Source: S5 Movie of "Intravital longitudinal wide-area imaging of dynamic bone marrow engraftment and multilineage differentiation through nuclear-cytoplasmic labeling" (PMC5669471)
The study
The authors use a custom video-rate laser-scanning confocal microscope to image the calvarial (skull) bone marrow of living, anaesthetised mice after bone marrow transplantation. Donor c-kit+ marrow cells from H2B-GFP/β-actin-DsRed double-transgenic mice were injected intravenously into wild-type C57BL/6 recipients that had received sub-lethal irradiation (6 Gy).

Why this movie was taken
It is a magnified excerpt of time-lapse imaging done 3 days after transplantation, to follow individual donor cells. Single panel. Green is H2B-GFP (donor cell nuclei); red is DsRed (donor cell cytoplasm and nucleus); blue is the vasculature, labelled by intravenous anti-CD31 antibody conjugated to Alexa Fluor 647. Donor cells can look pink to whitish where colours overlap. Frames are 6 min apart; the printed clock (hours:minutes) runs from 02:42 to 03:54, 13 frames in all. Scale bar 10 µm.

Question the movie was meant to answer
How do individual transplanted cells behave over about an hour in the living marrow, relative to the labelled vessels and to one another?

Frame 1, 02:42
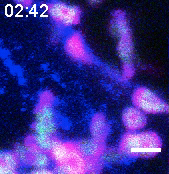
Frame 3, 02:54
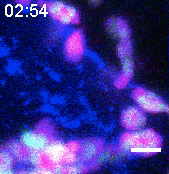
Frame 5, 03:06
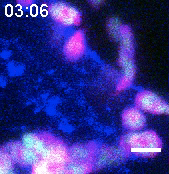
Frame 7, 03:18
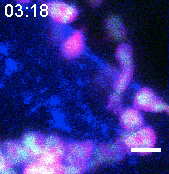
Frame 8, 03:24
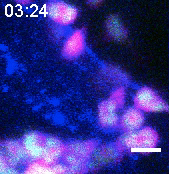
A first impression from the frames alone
A donor cell on day 3 moves from the marrow side to the vessel side of the endothelial line. Seen: a DsRed-rich tip passes the line first (02:48-03:06), the chromatin follows as a thin strand (03:18), and the whole cell lies on the vessel side by 03:24. Known: homing is usually pictured as movement from blood into marrow. Inference: if this is true crossing, a homed cell or its progeny may re-enter a sinusoid within days of transplantation, so early lodging could be reversible. One optical section leaves gliding above or below the wall open.

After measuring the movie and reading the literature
A transplanted marrow cell squeezes across a vessel-wall line
In one recording made three days after a marrow transplant, one long donor object, made of one or two cells, narrows and passes cytoplasm-first through a labelled vessel-wall line, an event the authors already reported, although a flat image cannot prove that it entered the bloodstream.

The test that would decide entry into blood cannot be run: there is one image plane, no luminal dye and no junction label. What follows concerns one object, in one field of one mouse.

The motion itself is real. A long donor object on the dark side of a CD31-marked line pushes a DsRed-rich tip across; H2B-GFP chromatin follows as a thin strand, and by 03:24 the whole object lies on the mottled-blue side. Measured against a fitted wall, DsRed beyond the line goes from 0.15 to 0.59 over frames 1-7, with a small dip at frame 5, and to 1.00 at frame 8; GFP goes from 0.01 to 0.53 and then 1.00. The wall stays in place and summed signals are roughly kept, which argues against drift or a focus swap.

S5 is a crop of S1, so S1 is not a repeat. An earlier cell at the same wall looked like a second crossing, but it was already 0.97 past the fitted line in the first frame, so I drop it. In S2, 18 sampled frames were viewed without tracking. There is no independent repeat.

Whether endothelium was pierced is untested. The waist at the line fits transmigration. Sliding over or under the wall, or moving inside marrow, would look similar, and antibody colour rises in cells on both sides. A round object at the authors' arrow later stays still, but it has weak nuclear GFP and may not be the same cell, so lack of wash-out is weak evidence. I put true entry at about 0.5. That an earlier-lodged cell left its site is not shown.

The source paper already reports the event: Fig 4C and the text say two perivascular cells 'entered into the vascular sinus'. I had favoured one cell, but the control weakens this. Summed DsRed and GFP match single compact neighbours, yet the area is 1.2 to 2.2 times theirs, and the later images could be two cells. One versus two stays open.

The nearest other paper opened, PMC5343427, saw marrow cells crossing the cavity or vessels on day 9 after transplantation; PMC4649139 saw high day-3 motility. Only the cytoplasm-then-chromatin order is added here. The finding is confirmed as seen, already in the source, and of low interest.

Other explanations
1) Gliding over or under the wall. For: single plane, en-face CD31 mottling on the blue side. Against: constriction and chromatin thinning at the line. About 0.3.
2) The line is the edge of a marrow cavity and the object moves within extravascular marrow. For: dark areas in Fig 1B look like non-marrow (inference), and cells divide in the blue area. Against: several motile donor cells occupy the dark strip, and the authors call it perivascular. About 0.2.
3) One cell or two (separate question; the authors say two). For one: a single main connected GFP component; at frame 8 all clear GFP lies under the white arrowhead and the yellow-arrow part is near blue-spill level (G 59 against about 47 expected); summed DsRed (about 100k) and GFP (29-38k) lie within the range of compact neighbours (75-106k and 24-42k). For two: area 104-141 µm² is about 1.2 to 2.2 times those neighbours (63-88 µm²); two chromatin lobes in frames 5-7; later a large, weakly GFP+ object at the yellow arrow looks separate from the nucleus that crossed. The paper's 210 ± 81 µm² is an in vitro mean and a poor yardstick here. About 0.5 each.
4) Artefact (drift, splice, focus swap). Against: stable wall and roughly conserved signal. Below 0.03.
5) Wrong direction: rejected; motion is dark side to blue side.

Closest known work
Nearest: PMC5669471 (source, opened): same event, direction and vascular reading. Left as new: only the measured order (DsRed before GFP) and the open question of cell number. PMC5343427 (opened, passages): two-photon calvarial imaging after lethal irradiation and transplantation; some BM cells migrated across the cavity or the blood vessels on day 9, clusters shift site, and FITC-dextran leaks early. Same kind of movement; differs in dose and day, and no cytoplasm-then-nucleus sequence was described in the passages read. PMC4649139 (opened, passages): transplanted human and mouse stem and progenitor cells are highly motile on day 3; no crossing direction in the passages read. PMC7311390 (abstract only): trans-endothelial migration in homing, the opposite direction. PMC3703413 and PMC3310200 (abstracts only): reviews of homing and mobilization.

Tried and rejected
Drift, splice and focus swap rejected. Antibody colour as lumen tracer: blue/red in donor cells rises from 0.87 to about 1.6 in S1, from 0.93 to about 1.4-1.5 in S2, and from 0.85 to 1.56 in dark-side cells, so it is uninformative. A second crossing at 00:06-01:48 looked likely by eye but was 0.97 past the fitted line from frame 1, so it is dropped; the line was taken from later frames, so a small wall shift is possible. My first use of area to favour one cell failed its control against neighbours in the same frames. Automatic segmentation merged cells in frames 6-8 and was replaced by polygons. Literature searches found no closer paper than the source.

